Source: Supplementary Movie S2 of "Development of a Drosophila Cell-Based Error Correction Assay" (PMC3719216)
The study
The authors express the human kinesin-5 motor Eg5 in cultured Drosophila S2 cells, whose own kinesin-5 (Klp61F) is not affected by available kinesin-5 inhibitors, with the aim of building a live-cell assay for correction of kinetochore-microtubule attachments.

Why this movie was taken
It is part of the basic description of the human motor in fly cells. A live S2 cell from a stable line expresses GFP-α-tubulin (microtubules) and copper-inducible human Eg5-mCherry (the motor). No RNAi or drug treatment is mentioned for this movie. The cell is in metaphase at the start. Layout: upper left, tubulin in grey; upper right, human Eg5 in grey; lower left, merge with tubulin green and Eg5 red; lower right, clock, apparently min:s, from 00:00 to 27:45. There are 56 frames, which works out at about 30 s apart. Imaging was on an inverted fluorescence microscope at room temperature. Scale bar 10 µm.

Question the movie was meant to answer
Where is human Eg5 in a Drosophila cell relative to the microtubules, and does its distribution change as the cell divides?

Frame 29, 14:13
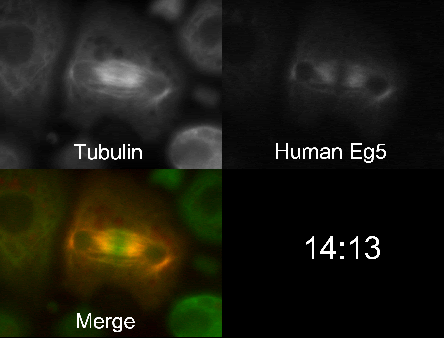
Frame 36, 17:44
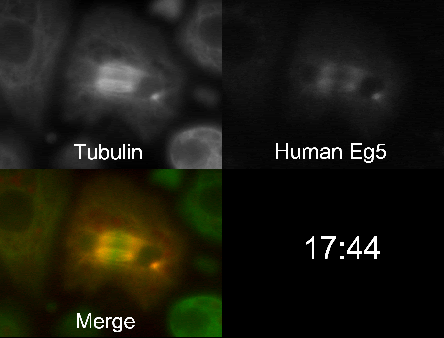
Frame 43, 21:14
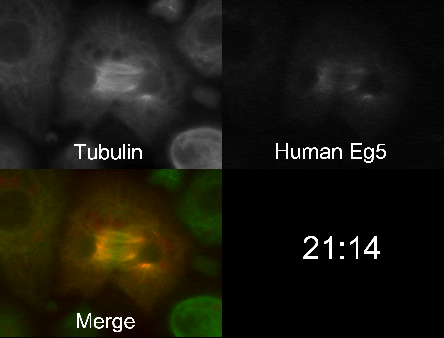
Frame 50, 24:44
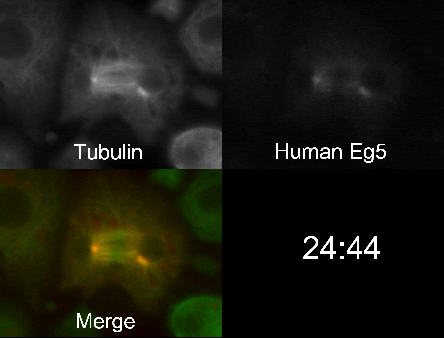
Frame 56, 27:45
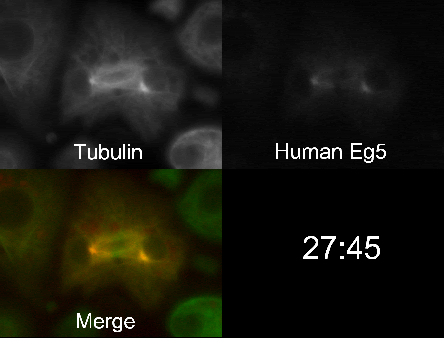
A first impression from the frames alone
Presumed centrosome travels around its daughter nucleus to face the central spindle, and a second focus appears in the mirror position. Seen: a compact focus of tubulin and Eg5 starts behind one chromatin zone, moves along its edge between 14:13 and 21:14, reaches the barrel corner by about 23:14 and then shifts toward the middle of the barrel end. A focus lies at the other barrel end from 22:14. Established knowledge: centrosome movement toward the intercellular bridge is reported in zebrafish and human cells (PMC8933627). Here it occurs with a broad, unpinched central spindle, so a narrow bridge is apparently not needed. Inference: microtubules linking aster and barrel could pull it, or the nucleus could rotate and carry it.

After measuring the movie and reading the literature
A spindle-pole focus travels around its daughter nucleus
In one dividing fly cell, the bright focus at one of its two spindle poles (presumably a centrosome) moved about 120 degrees around its daughter nucleus toward the sister nucleus while the microtubule band between them was still broad; a focus also appeared at the band's other end, but how it got there was not seen.

This is one cell and one fully followed focus. There is no centriole marker, chromatin marker, depth information or telophase without Eg5, so identity and cause are not tested.

When an animal cell finishes mitosis, each centrosome sits on the far side of its daughter nucleus, where it had been a spindle pole. In this Drosophila S2 cell, one apparently does not stay there. A compact focus of tubulin and human Eg5, continuous with the anaphase pole, slides along the edge of the right daughter nucleus. Its bearing turns from 22 degrees off the outward axis at frame 30, through 90 at frame 42, to 140 at frame 56, at 2.4-3.2 um from the nuclear centre. Kymographs in both channels show one unbroken line. Between frames 30 and 43 the focus moves 3.9 um and the nucleus 0.7 um. Drift is 0.2 pixels or less, and a focus or display step at frames 37-38 does not interrupt the track. Radiating fibres make a centrosome the natural reading.

Some measurements limit this. From frame 43 to 56 the nucleus moves 1.6 um and the focus 1.8 um, so the last part of the swing is not clearly the focus's own movement. The bearing twice steps back. From about frame 46 the focus is elongated and meets the barrel corner, with the two channels' peaks about 1 um apart at frames 47-48.

The left side is weaker. Its polar focus fades by frame 32, leaving faint branches, and a focus brightens at the barrel end in frames 44-46. The same tracking that follows the right focus loses this one. Arrival from another plane and gathering of microtubule ends both remain open; barrel-end narrowing does not decide, because the equator narrows too.

The barrel is 5-7 um wide during most of the travel, so the movement began without a narrow bridge in this cell. Pulling by fibres, motors and nuclear rotation are all untested. Of five other movies, two reach telophase and neither can test it.

The source paper places Eg5 on centrosomes, midzone and midbody, without describing such a path. The nearest paper shows mammalian centrioles migrating along the new nuclear envelope, usually towards the bridge, in 44-75% of cells; zebrafish and HeLa cells behave similarly. What is left as new is a finely sampled fly example with an early start. Ten title-and-abstract searches found no S2 report. A new case of a known kind, of modest interest.

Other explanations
1) Focus is converging central-spindle minus ends. Right: about 7%; against, it exists at the pole before and during travel; for, it merges with the barrel corner late. Left: about 40%; for, it rises in place over about 1.5 min and the barrel end narrows; against, the equator narrows as well and the pole-side focus had gone.
2) Nucleus rotates carrying an attached centrosome: about 25%, a variant of mechanism. For, constant radius. Against, nearby dark vesicles show no obvious sweep (by eye only, and outside the nucleus). Not testable.
3) Nucleus moves past a fixed focus: rejected for f30-43 (0.7 against 3.9 um), about 2%; NOT rejected as a contributor for f43-56 (1.6 against 1.8 um).
4) Drift, refocus or display change: about 2% for the right track. Change of plane may explain loss of the left focus, though loss began at f31, before the f37-38 step.
5) Eg5 overexpression, or a cell failing cytokinesis: cannot tell.

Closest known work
NEAREST, PMC2893098 (opened): centrin-EGFP and mCherry-tubulin in HeLa, MCF 10A, KP-7.7. Centrioles or the whole centrosome migrate along the new nuclear envelope before abscission, usually one way towards the bridge, in 44-75% of cells by line, differing between daughters. Same: route, direction, stage, difference between daughters. Differs: mammalian, centriole marker, 10 min frames. Left as new: one fly S2 cell, 30 s sampling, start with a 5-7 um wide midzone, Eg5-expressing.
PMC8933627 (opened): zebrafish and HeLa centrosomes move to the cytokinetic bridge, Rab11 and pericentrin dependent, the oldest sometimes followed by the youngest; centrosome age is known there and not here.
PMC3080273 (opened by keyword): S2 anaphase B timing and lengths; the passages returned give no telophase centrosome path.
PMC2850381, PMC10791920 (abstracts only): nucleus-centrosome linkage at mitotic entry.
Ten searches returned no report of this path in S2 cells; they cover titles and abstracts of open papers only, so absence is weak evidence.

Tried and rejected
Drift and the f37-38 refocus as causes of the right track. Nuclear translation as the cause in f30-43; it could not be rejected as a contributor in f43-56. Brightest-spot detection, which jumped to the barrel in early frames; replaced by continuity tracking. Following the left focus with the same kymograph that follows the right one: lost after f32-36. Barrel-end narrowing as specific proof of convergence: fails, since the equator narrows too. Repeats in Movies 1 and 6: not testable. Nuclear rotation: no landmark.

